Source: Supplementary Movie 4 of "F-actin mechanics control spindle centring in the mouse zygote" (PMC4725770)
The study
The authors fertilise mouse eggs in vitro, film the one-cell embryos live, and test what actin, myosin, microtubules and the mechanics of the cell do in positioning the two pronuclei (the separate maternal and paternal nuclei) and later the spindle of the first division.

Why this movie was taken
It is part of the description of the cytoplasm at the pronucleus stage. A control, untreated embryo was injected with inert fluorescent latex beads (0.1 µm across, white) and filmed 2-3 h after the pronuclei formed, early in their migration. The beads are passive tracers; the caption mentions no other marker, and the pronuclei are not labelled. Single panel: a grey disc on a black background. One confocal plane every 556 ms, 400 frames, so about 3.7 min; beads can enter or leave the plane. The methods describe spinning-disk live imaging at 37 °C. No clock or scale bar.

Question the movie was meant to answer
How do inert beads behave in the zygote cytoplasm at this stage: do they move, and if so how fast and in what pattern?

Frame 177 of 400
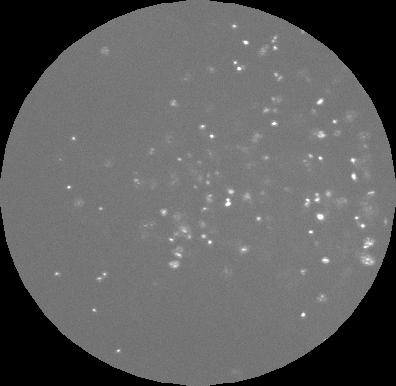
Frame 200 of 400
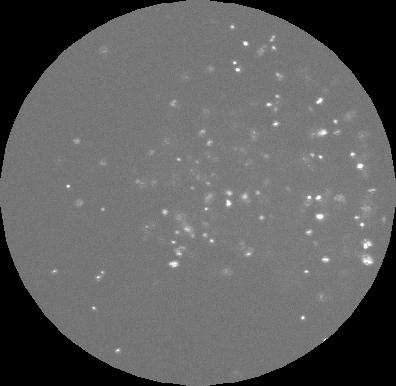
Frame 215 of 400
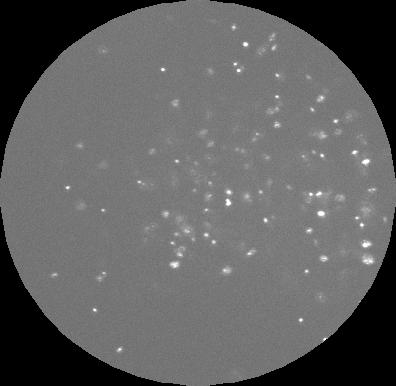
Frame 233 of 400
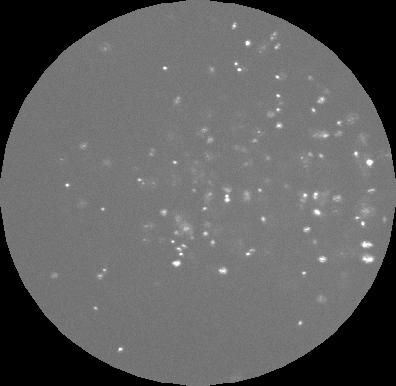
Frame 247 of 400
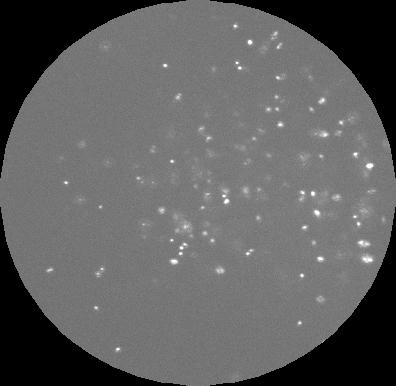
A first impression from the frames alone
Isolated straight run of an inert bead at about 2 µm/s. A hazy bead leaves its place and a sharp bead stops about 5 µm away by frame 206. The notes followed it in every frame, with peak speed near 3 µm/s, and it then creeps back about 0.8 µm. Neighbours move 0.5 µm or less, and 97% of 2 s windows across the film are below 0.2 µm/s. The bead has no designed motor link, so hitchhiking on an organelle is the leading guess. Known motors can reach such speeds, but microtubules here lack a classical centrosomal array, so the track is unknown. The slow return could be elastic recoil after release.

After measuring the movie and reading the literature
An inert bead makes a sudden straight run
In one living one-cell mouse embryo, a tiny injected plastic bead that had stayed almost in place for nearly two minutes suddenly ran about 5 micrometres in a straight line in under three seconds and stopped, while the beads around it hardly moved; what drove it was not tested.

What drove this run was not tested: no bead movie with a drug or a labelled track is available, and my search for fast actin foci returned nothing. What follows separates seen from inferred.

Seen: in Movie 4 one bead, slightly out of focus in the sparse half of the zygote, stays near one place for 200 frames (about 110 s). Between frames 200 and 205 it travels 28.6 px on an almost perfect line (straightness 0.997), comes into focus and stops abruptly. It is visible in every frame; its old site is empty afterwards and its new site was empty before. That rules out one bead leaving while another enters. With an inferred pixel of 0.165-0.19 um, it covers 4.7-5.4 um at a mean of 1.7-2.0 um/s. The peak near 3 um/s holds only for the less certain peak-based position; the centroid gives 2.1-2.4. Neighbours, the nearest about 5 um away, move at most 0.2 um, and 97.8% of 2.2 s windows are slower than about 0.19 um/s. The direction is mainly tangential, not plainly peripheral.

Count: 2 accepted runs in 3 embryos, one per embryo at two stages. The Movie 8 run is as long but slower, about 0.7 um/s. The mitotic movie has none accepted, with most of its weak hits judged from step lists only. Faint runs in the main movie are mostly missed (24% found at amplitude 30), so these are lower limits and allow no comparison of stages.

Inferred: held speed, straightness and abrupt stop suggest motor transport (about 75%), likeliest on microtubules (about 60%), which are dense in mouse zygotes (PMC7864974). The paper's actin foci average 0.18 um/s and its flows peak near 0.03 um/s. Against this: one event at this speed, and the 0.7 um/s run does not separate microtubule from actin motors. Hitchhiking and direct motor binding to the carboxylated beads (F8803) cannot be separated.

The return of 0.7-0.8 um fits an exponential of 2.2 s, compatible with recoil, but it appears in 1 of 2 runs.

In the text searched and Fig. 2, the paper gives mean bead velocities only; Figs 1 and 3-8 were not opened. My mean step is less than half the paper's mean, unresolved. The nearest opened precedent is PMC7326962: trapped particles with very occasional directed runs at about 1 um/s. What is new is only the case. Its use is a caution: a nominally inert tracer need not always be passive.

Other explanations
1. Actin/myosin-Vb vesicle carrying the bead (about 15%). For: the paper's foci and the myosin-Vb dependence of cytoplasmic flows; Movie 8's 0.7 um/s. Against: about 10 times the mean focus speed; fast tail unmeasured.
2. Local flow or drag by an unseen organelle (about 12%). For: the paper reads bead motion as consistent with flows; no neighbour within 31 px. Against: still beads from 5 um outward, straight 5 um path, abrupt stop.
3. Release of elastic tension, or a moving or buckling filament (about 10%). For: exponential return afterwards. Against: speed held for four intervals rather than decaying.
4. Free diffusion after escape from a cage (about 2%). Against: straightness 0.997.
5. Two beads, focus jump, drift, compression, splice (under 1%): excluded by checks.
Slow return: elastic recoil or tether about 50%, ordinary local motion about 30% (median 16-frame displacement 1.8 px), slow backward transport about 20%. Seen in 1 of 2 runs.

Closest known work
Nearest opened: PMC7326962 (passages). Viral nucleocapsids (radius 86 nm) in A549 cells hop between traps and 'very occasionally' move briefly in a directed way at about 1 um/s. Same: a similar-sized particle mostly trapped, with rare fast runs. Different: a viral particle, a somatic cell, a lower speed. What is left as new is only the case: a nominally inert bead in a mouse zygote.
PMC4725770 (source, passages): same movie, mean bead speed only.
PMC7864974 (passages): mouse zygote microtubule network, dynein-dependent pronuclear movement; no bead runs in the passages read.
PMC5688094 (passages): Drosophila oocyte, actin-driven active diffusion and microtubule-driven advection; ensemble measurement.
PMC9882315 (search abstract only): organelle hitchhiking in a fungus.
From memory, not retrieved, leads only: Adams and Bray 1983 (injected beads in crab axons) and Beckerle 1984 (saltatory motion of injected polystyrene beads in cultured cells). If recalled correctly they are the nearest precedents.

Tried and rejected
Two-bead swap, drift, focus jump, duplicate frames: rejected. Detector hits: main 16, Movie 8 3 (two are the same run), Movie 19 6. Besides the two runs I viewed five strips (four main, one Movie 19). The main ones were wobbling or blurred spots, plus one real 1-2 step hop of 8 px at frames 272-275; the Movie 19 one was a slow shift of about 7 px with a focus change. The remaining hits were judged only from step lists, mostly one large step in faint spots, so further short runs are not excluded. Outward transport: not supported (radial +0.41 and -0.21). General recoil: not supported (1 of 2; the Movie 8 fit did not converge sensibly). Bright-field granule runs in Movies 3 and 5: zero in data, also zero in shuffles; no positive control, since a check (with the actin-foci search) returned nothing, as did; counts for nothing. A check failed on an import.

